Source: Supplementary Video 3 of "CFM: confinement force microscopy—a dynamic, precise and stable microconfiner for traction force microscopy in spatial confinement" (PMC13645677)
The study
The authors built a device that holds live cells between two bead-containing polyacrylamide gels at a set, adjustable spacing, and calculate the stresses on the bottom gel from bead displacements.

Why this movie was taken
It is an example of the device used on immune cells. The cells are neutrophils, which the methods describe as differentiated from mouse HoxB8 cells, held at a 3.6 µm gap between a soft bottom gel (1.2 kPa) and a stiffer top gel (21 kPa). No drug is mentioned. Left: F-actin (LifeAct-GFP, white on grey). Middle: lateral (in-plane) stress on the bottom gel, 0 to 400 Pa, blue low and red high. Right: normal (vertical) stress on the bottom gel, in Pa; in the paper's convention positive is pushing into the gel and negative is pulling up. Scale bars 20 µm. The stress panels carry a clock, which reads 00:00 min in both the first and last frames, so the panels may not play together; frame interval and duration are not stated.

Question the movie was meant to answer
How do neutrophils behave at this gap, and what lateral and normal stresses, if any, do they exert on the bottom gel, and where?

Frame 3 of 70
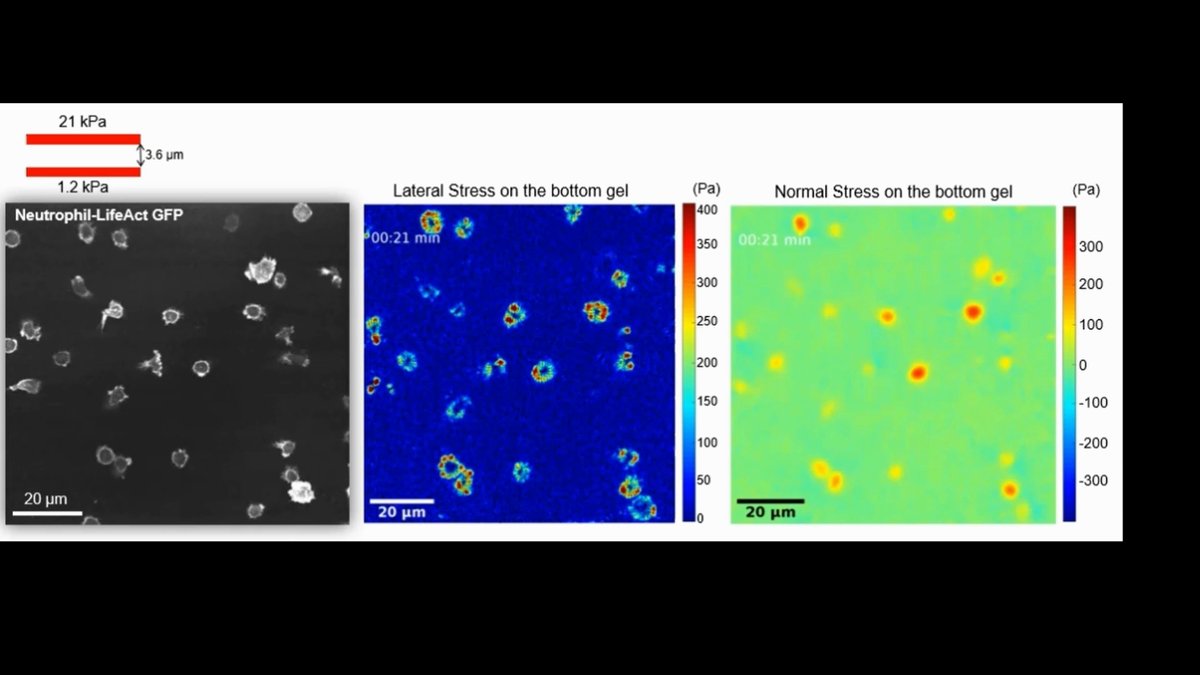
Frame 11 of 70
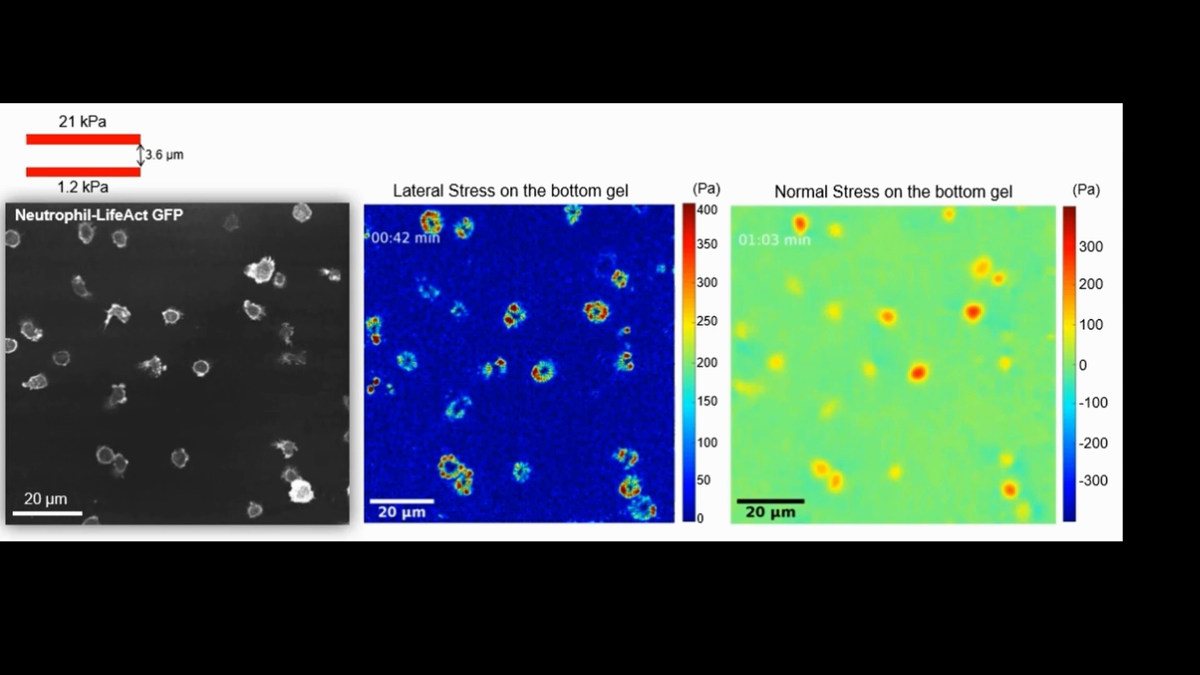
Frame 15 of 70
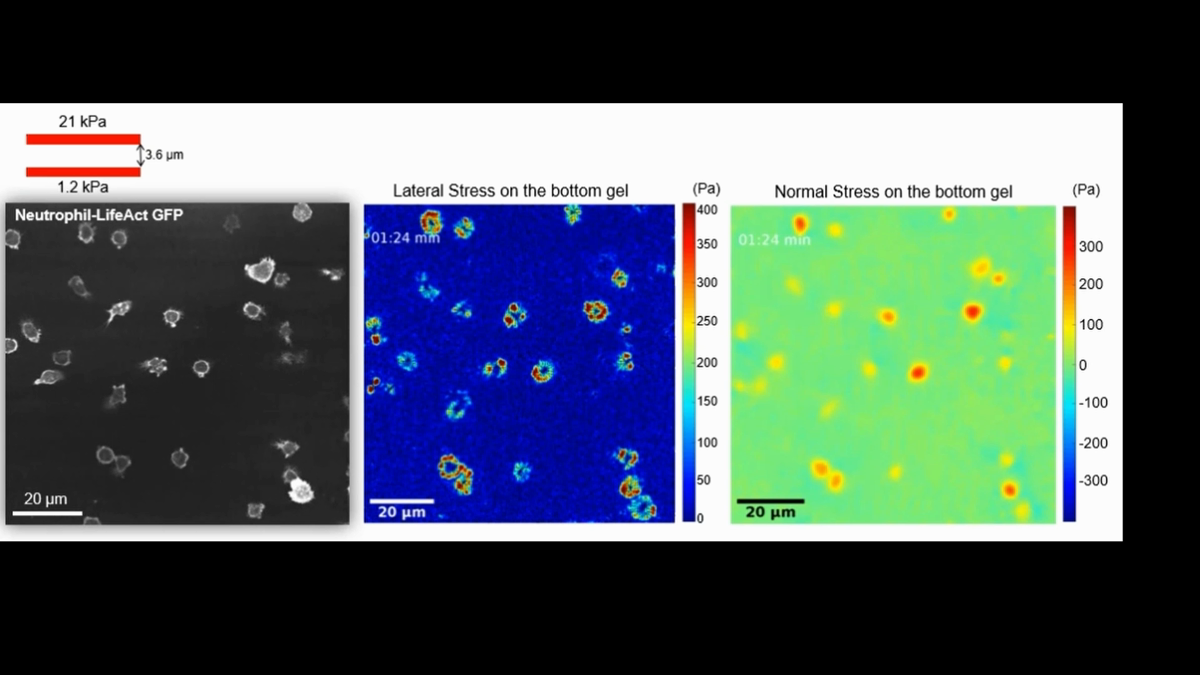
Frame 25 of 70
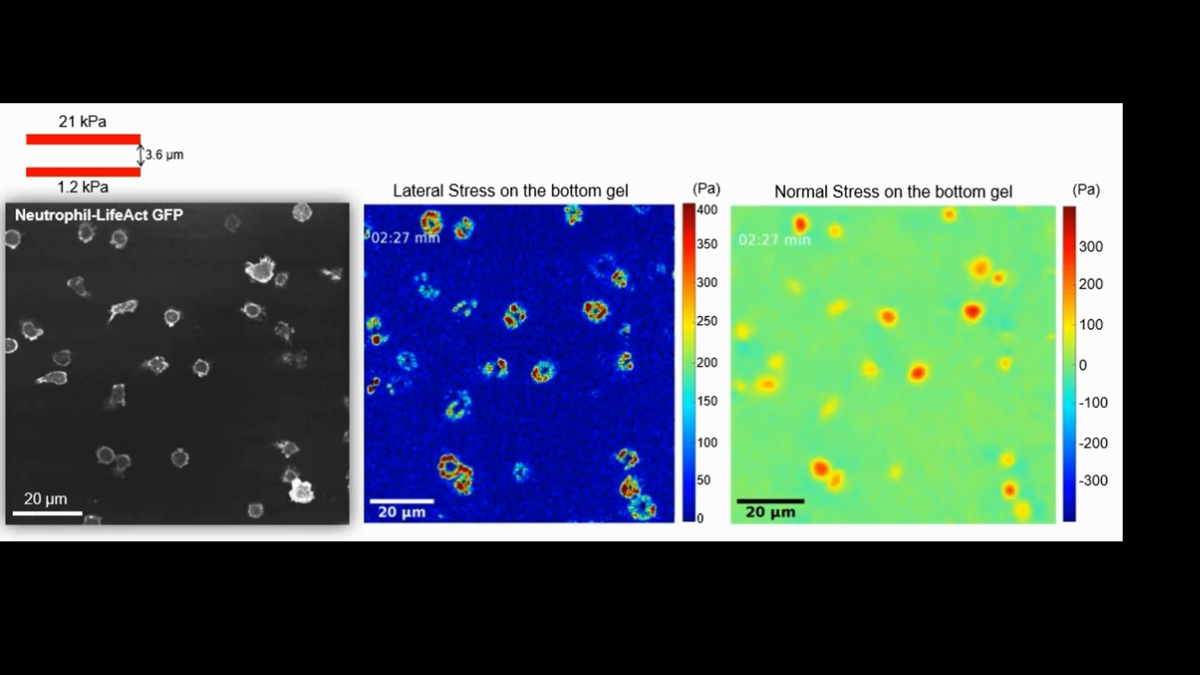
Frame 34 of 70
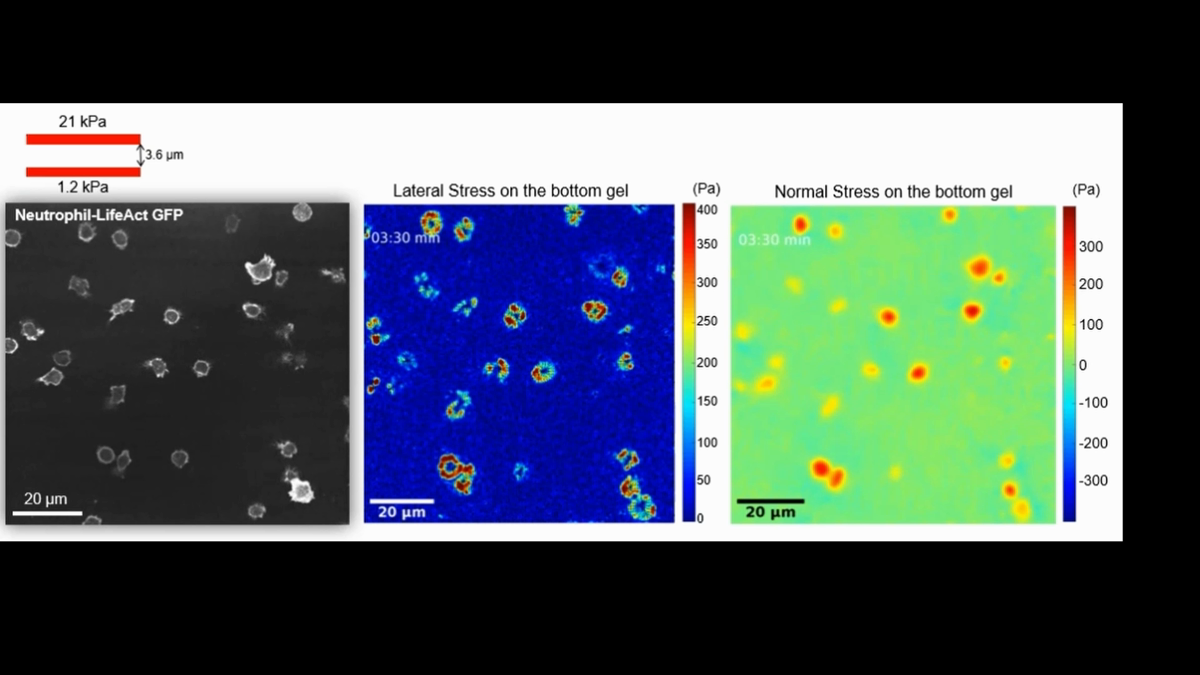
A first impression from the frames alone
Cells with similar downward load differ greatly in lateral stress, so indentation alone may not make the rings. Seen: late in the movie the large ruffled cell pushes at about 280 Pa with only a faint, wide lateral ring, while compact cells with comparable downward load have lateral stress at or beyond the 400 Pa display limit. Established: pressing a body into a soft gel produces some edge shear, depending on contact size, profile and friction. Inference: the difference could come from a broader, smoother load profile in the large cell, lower surface friction or adhesion, or extra cortical contraction in the compact cells. The notes describe the split. The further point is that it offers an internal test of the passive bulging explanation.

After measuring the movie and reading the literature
One squeezed neutrophil pushes hard, pulls weakly
In one field of squeezed neutrophils, one large cell pushes down as hard as nine strongly loaded neighbours but exerts far less sideways stress, so in this movie being pressed into a soft gel does not by itself set how strong the sideways-stress ring is.

Neutrophils in a 3.6 µm gap dent the soft bottom gel, and most also exert a ring of in-plane stress. Is the ring just the mechanical shadow of the dent? The experiments that would settle the cause, blocking myosin or integrins in neutrophils, are not available here, and this movie has no stress direction or side view. What follows is one field.

Seen: at 05:57, 13 of 21 measured cells have a vertical peak above 150 Pa. Eleven have a lateral-to-normal ratio of 1.14-2.25, often a lower limit because the display clips at 400 Pa. Two are below 0.4. One is a motile cell that passes through this range briefly. The other, the large ruffled cell, peaks at 312 Pa with the largest summed vertical force, yet its lateral 95th percentile is 81 Pa. It ranks lowest in 15 of 15 time points once strongly loaded, and at frame 2 is the only one of 15 cells below 1. The ring is above background.

Tested: from the displayed normal maps I estimated the in-plane stress that pressure on the tilted dent wall would give in 12 cells. The large cell exceeds it about two-fold, the motile cell about six-fold, the other ten about 6-18-fold. Poisson or no-slip coupling adds at most about 51 Pa. Width is not enough: three cells almost as wide have strong rings. So frictionless indentation probably does not make the strong rings.

Against: the model fits no cell exactly. The large cell's lateral stress scales with load to a power between 1.2 and 2.1 depending on background subtraction, so the passive law is not established. A blebbistatin-treated HeLa cell has a higher, not lower, lateral-to-normal ratio than the control HeLa cell, so the ratio does not report contraction. Friction during squeezing was not modelled, and the normal map is smoother than the lateral one.

Untested: that the large cell grips the bottom gel weakly, or holds the top gel. In Supplementary Fig. 2b lateral stress falls as a neutrophil leaves the soft gel. In Video 6, however, my clear drop is only in the last of ten sampled frames, and normal stress also vanished while lateral persisted.

The paper reports lateral/normal decoupling in HeLa cells and plots neutrophil stresses separately; I found no same-load comparison between neutrophils. The nearest paper opened found in-plane force rising without out-of-plane force in septic human neutrophils. What is left is one confined cell showing a known kind of independence: a useful internal control, not a new phenomenon.

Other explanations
1. Broader, smoother load profile. For: the large cell is the widest (5.9 µm) and has a lower steepest gradient (101 Pa/µm) than 8 of 11 compared cells. Against: 3 cells of 5.2-5.7 µm have ratios 1.47-2.04, and one of these (bottom right, near the panel edge) has a shallower profile (81 Pa/µm) and a lateral 95th percentile of 281 Pa against 81. As sole cause 10%.
2. Passive friction or adhesive drag while cells flatten or the gap settles. For: fibronectin-coated gel; fixed HeLa cells also gain lateral stress with strain; vertical load rises in most tracked cells. Against: it would need lateral stress comparable with or above normal. Not modelled or excluded; 25%.
3. Reconstruction artefact (uneven smoothing, Poisson ratio, large indentation). One regularised inversion serves the whole field, so both cell types should be hit alike. As cause of the split 10%; as a bias on absolute ratios, likely.
4. Large cell anchored to the stiff top gel. For: in Supplementary Fig. 2b lateral falls from about 80 to 42 Pa while normal ends near 56 Pa as a neutrophil leaves the soft gel. Against: no side view; normal there first dips below 20 Pa; and in my fixed window of Video 6 lateral dropped clearly only in the last of 10 sampled frames. A version of the main reading; 30%.
5. Focus, bleaching or panel timing: same clock in both stress panels at frame 62; stress comes from beads. Under 3%.

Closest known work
Nearest: PMC10330213 (passages read). Unconfined human neutrophils: septic cells raise in-plane force while out-of-plane force stays comparable; the two are said to be differentially regulated. Same: in-plane force varies at similar normal force. Left as new: only that one confined HoxB8 neutrophil shows it beside strong-ring cells in the same field, with a passive-contact estimate for comparison.
- PMC9189428 (passages read): ER-HoxB8 monocytes, peripheral traction ring plus central indentation explained by contraction and buckling. Here one cell indents with almost no ring. It also reports normal-force resolution about two-fold coarser than lateral.
- PMC13645677 (source, opened): HeLa lateral/normal decoupling over time.
- PMC12889812 (opened): zebrafish neutrophils, independent mechanisms for pushing and traction; no stress maps.
- PMC12019219, PMC11643633 (abstracts only): durotaxis of confined cells without focal adhesions, or amoeboid.

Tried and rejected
- Broader footprint as sole cause: 3 cells nearly as wide have strong rings.
- Frictionless pressing or Poisson leakage as cause of the strong rings: too small by about 4-fold or more in the strong-ring cells.
- Ring as noise: background 11-14 Pa.
- My own earlier claims withdrawn: 'ring radius 5.6 µm' and the 58 Pa ring mean (neighbour overlaps), 'load squared' (depends on background subtraction), and 'lateral stress preceded load' (cells are confined from frame 1).
- Video 6, fixed window, 10 sampled frames: lateral mean 55-85 Pa until the last frame (35), while normal ranged from -16 to 62 Pa. So normal also vanished while lateral stayed at 58: separation runs both ways. A strong normal spot there (95th percentile 159-200 Pa, clipped at 200) keeps a lateral 95th percentile of 108-236 Pa.
- Actin/stress overlap: actin needs 8-12% enlargement to register (correlation 0.74), so it was used only for identity and area.
- HeLa Videos 11, 13, 14 are not usable as neutrophil controls.
- Searches for a same-load neutrophil comparison under confinement: none found among open papers.

